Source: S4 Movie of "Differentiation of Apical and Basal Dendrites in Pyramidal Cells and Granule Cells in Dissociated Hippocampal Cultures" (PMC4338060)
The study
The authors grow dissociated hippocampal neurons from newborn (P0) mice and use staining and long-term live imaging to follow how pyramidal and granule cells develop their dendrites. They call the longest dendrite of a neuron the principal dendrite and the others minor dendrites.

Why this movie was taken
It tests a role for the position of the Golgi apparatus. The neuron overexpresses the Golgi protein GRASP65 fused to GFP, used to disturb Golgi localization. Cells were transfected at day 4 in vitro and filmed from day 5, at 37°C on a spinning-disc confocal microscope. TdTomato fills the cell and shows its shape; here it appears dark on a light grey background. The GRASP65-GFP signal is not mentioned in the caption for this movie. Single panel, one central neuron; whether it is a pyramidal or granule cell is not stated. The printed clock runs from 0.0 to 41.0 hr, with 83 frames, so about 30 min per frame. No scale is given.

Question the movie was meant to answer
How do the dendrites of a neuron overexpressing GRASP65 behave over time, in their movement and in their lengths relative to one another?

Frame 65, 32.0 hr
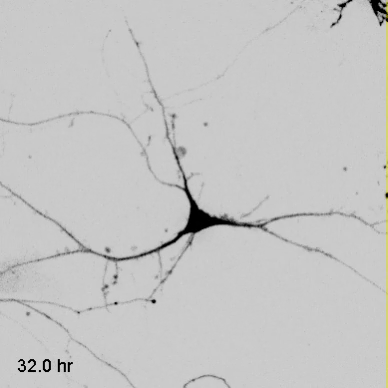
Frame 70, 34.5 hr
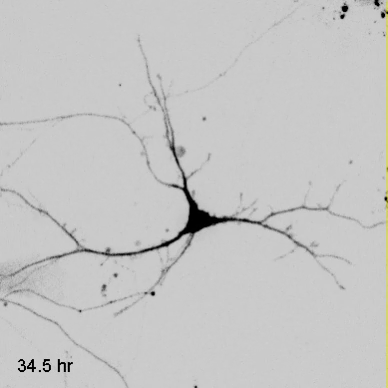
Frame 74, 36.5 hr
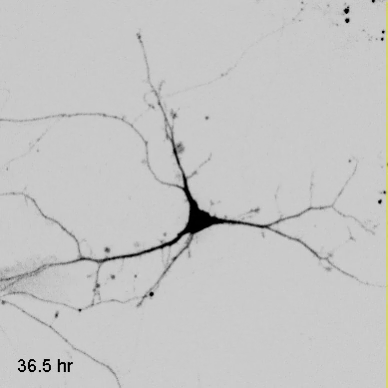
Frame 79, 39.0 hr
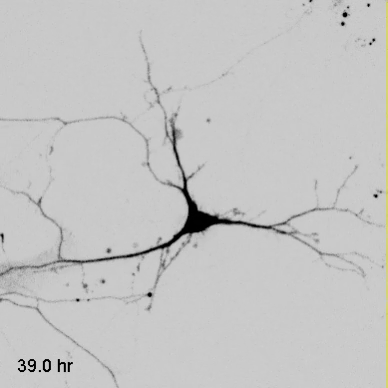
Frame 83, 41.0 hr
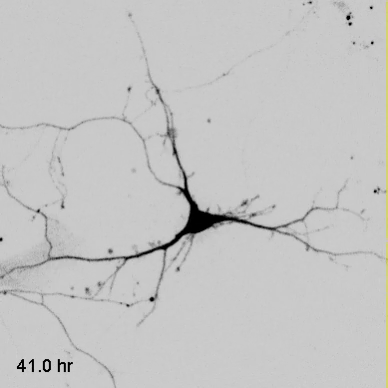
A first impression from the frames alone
A dendritic branch takes over the route of a soma-born neurite. Seen: the sprout leaves the soma and reaches the incoming neurite's swollen end by 31.5 hr. The stout dendrite's branch meets it, forms a clear Y by 38.0-39.0 hr, and by 41.0 hr the outer stretch continues from the stout dendrite while the sprout is a faint remnant. A possible precedent occurs at 21.0-23.0 hr, when a thin process from the underside of the soma runs beside the stout shaft and a downward branch starts near where they meet. Inference: the outer neurite may change parent by zippering or by local fusion and pruning of the old base, or the branch may simply have grown along a track. The first route would build a branch on the leading dendrite from a minor neurite without new tip outgrowth. Known: sister dendrites of many neurons normally repel each other, so sustained joining would be unusual.

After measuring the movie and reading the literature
New tip, not handover, at crossing neurites
Two thin processes of one young neuron crossed and lay together for hours, and the outer piece that seemed to change parent was really a new tip that appeared while the old outer piece was still there and then shrank away.

What cannot be shown comes first: this 2D movie at 30 min steps does not prove which parent owns the new outer process. Along the shared stem above the swollen end I could not resolve two filaments at f77-78, although the same measurement separates pairs in places at f70-75. Continuity, height and adhesion are untested.

What can be shown is that the outer piece did not change hands in this one event. The start and end pictures invite that reading: a sprout from the soma passes the swollen end from 31.5 h, a Y forms, and by 41 h the stem continues from the stout dendrite while a fainter sprout touches it. The branch goes from a third of the sprout's peak signal at f68-76 to 1.2-2.4 times it at f80-83. But at f78 a new tip appears in a direction that was empty in 12 of 12 frames f66-77, and in both frames of the switch, f78 and f79, the sprout's own outer piece is still there on its separate course, weak by f79. By f80 it is gone and the new tip is longer. This matches the result that the first reader said would refute the idea.

Earlier the sprout crossed the shaft branch rather than meeting its tip (f63-64), and a branch end lay free on the far side at f70-72. The supposed precedent at 21-23 h is also a crossing followed by retraction: 0 of 2 crossings followed shows a proven handover.

That the new tip is the shaft branch's is likely (78%), because its arm brightens one frame before the tip appears. Against this, two branches seem to merge into that arm, which could brighten it, and stem signal does not fall between f78 and f83 as expected if the sprout left it. A side shoot of the sprout remains possible (14%); fusion with pruning is unneeded (about 4%).

Sister processes also overlap for hours in 2 of 3 other movies by eye, without a seen handover, so overlap is not specific to GRASP65 overexpression. The paper plots rapid turnover in control cells, about 8-9 dendrites gained and 8 lost per 12 h at DIV 7 (Fig 4B), and shows this cell only every 10 h (Fig 7F). The nearest opened paper, PMC3788765, already describes hours-long dendritic contacts and retraction at this age. What is left is one sequence of ordinary growth and retraction; interest is low.

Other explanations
(a) New tip from the shaft branch, old piece retracting: ~78%. 
(b) New tip is a side shoot of the sprout, so the shared stem would later be linked to the branch by overlap: ~14%. For: stem unresolved at f76-83, stem signal not falling. Against: the sprout ends faint while the branch is continuous in brightness with the stem at f81-83. 
(c) Local fusion and pruning so that the stem above the ball (not the outer piece) changes parent: ~4%. For: Y and dominance switch; stem unresolved. Against: nothing requires fusion, free end at f70-72. The original form, transfer of the same outer piece, ~1%. 
(d) Shaft zippering as the sole cause: ~2%; it may shift the Y but does not make a new outer tip. 
(e) Drift, splice or display artefact: ~1%; both tips share frames. 
Crossing at different heights without contact is compatible with (a) or (b) and untestable in this 2D movie.

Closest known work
Nearest: PMC3788765 (opened by keyword), rat hippocampal neurons 3-7 DIV: branches and primary dendrites protrude and retract; dendritic filopodia touch mostly for at least 1 h, sometimes 1-24 h, then detach and retract. Same age, system and contact time; differs in being filopodia rather than one branch succeeding a neurite. 
PMC12578326 (opened by keyword): sister and non-sister branches run parallel in hippocampal culture more than chance; differs: antibody-stained static arbors, no succession. 
PMC5478281 (opened by keyword): axon shafts zipper into Ys; differs: axons. 
PMC6605669 (opened by keyword): touching sister dendrites in worm PVD retract; differs: here overlap lasts about 7-8 h. 
Left as new: only the particular sequence in one cell, with no demonstrated mechanism.

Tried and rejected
Handover of the outer piece: rejected by coexisting outer pieces at f78-79. Precedent at 21-23 h: rejected; at f44 a branch leaves the shaft while the soma process keeps its own end near (172,258), and at f54-57 a faint line in continuation of the process passes that branch to the lower left (f55 row 276: peaks 26 and 51), gone back to the branch by f58-59. Stem = branch alone at f82-83: dropped as evidence, since f76 and f78 also fall short of the sum of the arms. Stem width as a test of two filaments: inconclusive. One debris window for drift: invalid.

